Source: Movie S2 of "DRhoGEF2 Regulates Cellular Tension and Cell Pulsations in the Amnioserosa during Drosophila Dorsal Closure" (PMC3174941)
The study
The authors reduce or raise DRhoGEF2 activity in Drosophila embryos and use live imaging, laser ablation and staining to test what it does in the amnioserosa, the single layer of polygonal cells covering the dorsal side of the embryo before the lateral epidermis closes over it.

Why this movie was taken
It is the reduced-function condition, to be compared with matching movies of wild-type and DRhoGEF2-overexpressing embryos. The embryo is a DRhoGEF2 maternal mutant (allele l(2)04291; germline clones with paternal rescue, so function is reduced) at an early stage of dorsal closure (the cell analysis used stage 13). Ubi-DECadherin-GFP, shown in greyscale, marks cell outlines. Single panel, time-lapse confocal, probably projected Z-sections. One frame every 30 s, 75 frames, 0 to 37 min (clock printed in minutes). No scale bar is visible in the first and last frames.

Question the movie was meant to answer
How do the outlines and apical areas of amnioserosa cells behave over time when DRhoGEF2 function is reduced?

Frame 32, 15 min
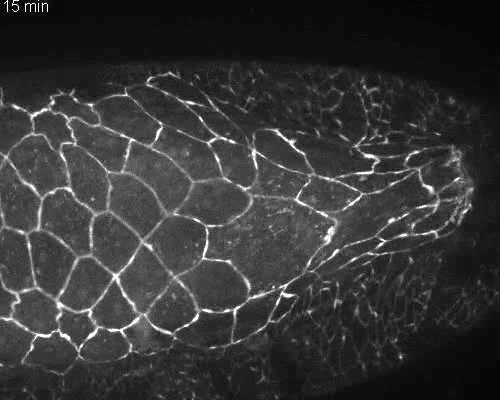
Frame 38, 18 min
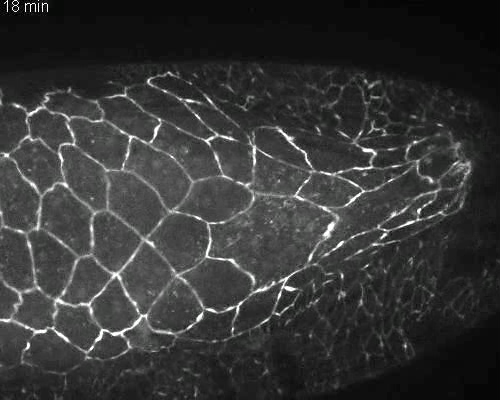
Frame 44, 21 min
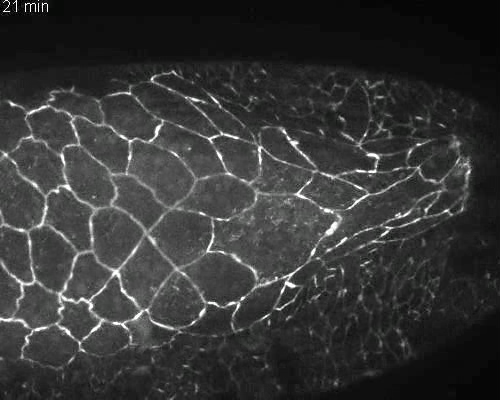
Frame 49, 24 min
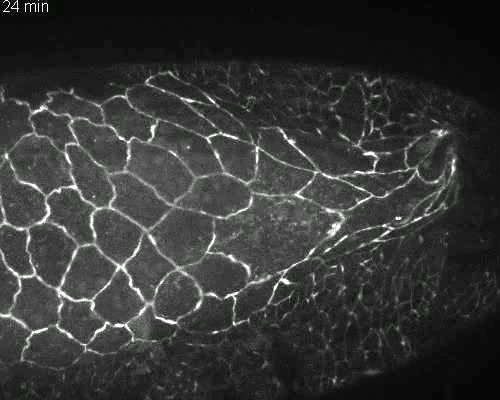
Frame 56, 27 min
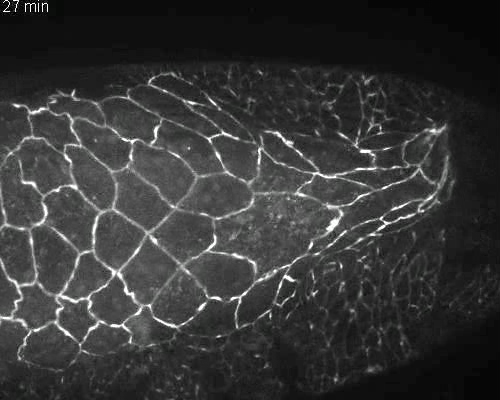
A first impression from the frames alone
One junction becomes zigzag and stays so for about 20 min while its cells keep pulsing. Seen: this junction is nearly straight for most of the first 12 min, turns wavy around 15 min and keeps kinks, often a clear step, in nearly every later close-up, although adjoining cells shrink and re-expand. The notes report junctions smoothing on re-expansion; this one is an exception. Inference: a single contact can hold excess length for longer than a pulse, so slack is not just a readout of the current contraction. Excess junction may be added here or not removed, perhaps because shortening of the junction is uncoupled from apical contraction.

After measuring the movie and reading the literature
A cell border stays slightly crinkled between pulses
One border between two cells in a fly embryo becomes slightly crinkled and keeps some kink while both cells pulse, but the crinkle is only a few per cent of its length, eases partly between contractions, and similar borders occur elsewhere in this embryo and in a normal one.

What cannot be tested comes first: there is no junction cut, membrane marker, Z data or second embryo at this time resolution, so the cause of the kink stays an inference.

The border lies between a large central amnioserosa cell and a smaller neighbour, running from a four-way vertex toward the epidermis. I followed this one junction in all 75 frames. It begins almost straight, with 0.2-0.6% excess length, bows at 5-9 min, straightens by 13 min, and carries a visible kink from about 16 min. A ridge trace then finds at least 1.4% excess in every frame.

The stronger claims weaken. Once the simple arc is removed, the smoothed trace stays above 1% for only 13 frames at a stretch. The excess eases when the smaller cell expands (detrended correlation -0.52), although at that cell's four area peaks it still climbs: 0.5, 0.9, 2.3 and 5.0%. So slack is neither frozen nor purely a readout of the present pulse. Junction length falls overall from about 43 to 36 pixels, tracking vertex distance closely. It regrows from 32.6 to 38.1 pixels in the last five minutes, slightly more than the chord, so local addition is unlikely but not excluded.

Nor is the junction exceptional. Ten of 70 junctions here and 9 of 77 in wild type exceed 2% for at least 20 min, against 0 of 48 in the overexpression movie. These automated counts include arcs and some segmentation errors. Of the six longest arc-corrected wild-type cases I viewed, one is invalid, two are uncertain and three are clean, one of which straightens. Waviness of similar duration therefore exists in the wild-type embryo, though stages are not exactly matched. The other mutant movies are too short or too coarse to test it.

The governing idea is published for this tissue. PMC6291457 reports wild-type straightness near 0.95, ruffled junctions when endocytosis is blocked, and faster removal when junctions are slack. The target, at 0.94-0.98 late, lies near that level. The source paper itself mentions only that wild-type membranes are wigglier than overexpressing ones; none of its seven figures plots junction slack.

One loose end is the tissue-wide median, which rises from 0.6 to 1.9% over 70 junctions in this embryo but not in the other two. It starts straighter than wild type and ends near it, so later onset of normal waviness explains it as well as faulty removal. I judge the finding real in outline, small and already explained.

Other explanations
1. Junction material added: for, contour regrows from 32.6 to 38.1 px in frames 66-75, exceeding the chord gain by about 0.9 px, and relative brightness rises; against, net contour falls over the movie. About 0.1.
2. DRhoGEF2 loss specifically slows junction removal: for, median T over 70 junctions rises 1.006 to 1.019, while 77 wild-type junctions go 1.011-1.017-1.013 and 48 overexpression junctions 1.008-1.006; against, one embryo each, staging not exactly matched, start unusually straight and end near wild type, long-run counts similar (10 of 70, 9 of 77). About 0.08.
3. Tilt or fold in projection, or a bright punctum beside the junction: for, kink is bright and a few px wide, no Z data; against, a continuous displaced line through many frames. About 0.1.
4. Pure readout of current contraction: for, detrended correlation -0.52 and the 13-frame arc-corrected run; against, T at re-expansion peaks climbs 1.005 to 1.050. Rejected as sole cause.
5. Defocus or compression: rejected as sole cause.

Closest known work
Nearest: PMC6291457 (opened). Same tissue and same measure (inverse of T); wild-type straightness about 0.95, ruffling when Rab5 is blocked, lower recoil when ruffled, removal rate rising with slack. It already holds the idea that slack reflects contraction against removal. Left as new: only one kink followed through successive pulses in a DRhoGEF2 mutant, and an unreplicated tissue-wide drift.
PMC10775355 (opened): recoil insensitive to straightness below about 0.93, rising above it; the target mostly lies above, so it need not be tension-free.
PMC8061695 (opened): review; wrinkled junctions are endocytosed.
PMC3997421 (opened by word search): amnioserosa mechanics and E-cadherin FRAP; no straightness data in the passages returned.
PMC3174941 (source, opened): wiggliness noted in wild type and overexpression.

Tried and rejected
Full return to straight at re-expansion (no, partial); net contour growth (no overall, but regrowth in the last 5 min); uniqueness (no); absence in wild type (no); frame duplication, splicing, progressive defocus (no). The earlier count of 6 of 77 wild-type junctions by arc-corrected run was checked by eye: 111/146 has misplaced end-points and is discarded, 26/36 and 35/46 have uncertain end-points though visibly wavy in many frames, and 122/139, 78/100 and 84/101 are clean, the last becoming straight. The 9 of 77 count at T above 1.02 was not checked individually and may include over-segmented pieces or plain arcs. The same limit applies to the main-movie counts. Integrated E-cadherin was not taken as conserved membrane because whole-frame brightness also rises.

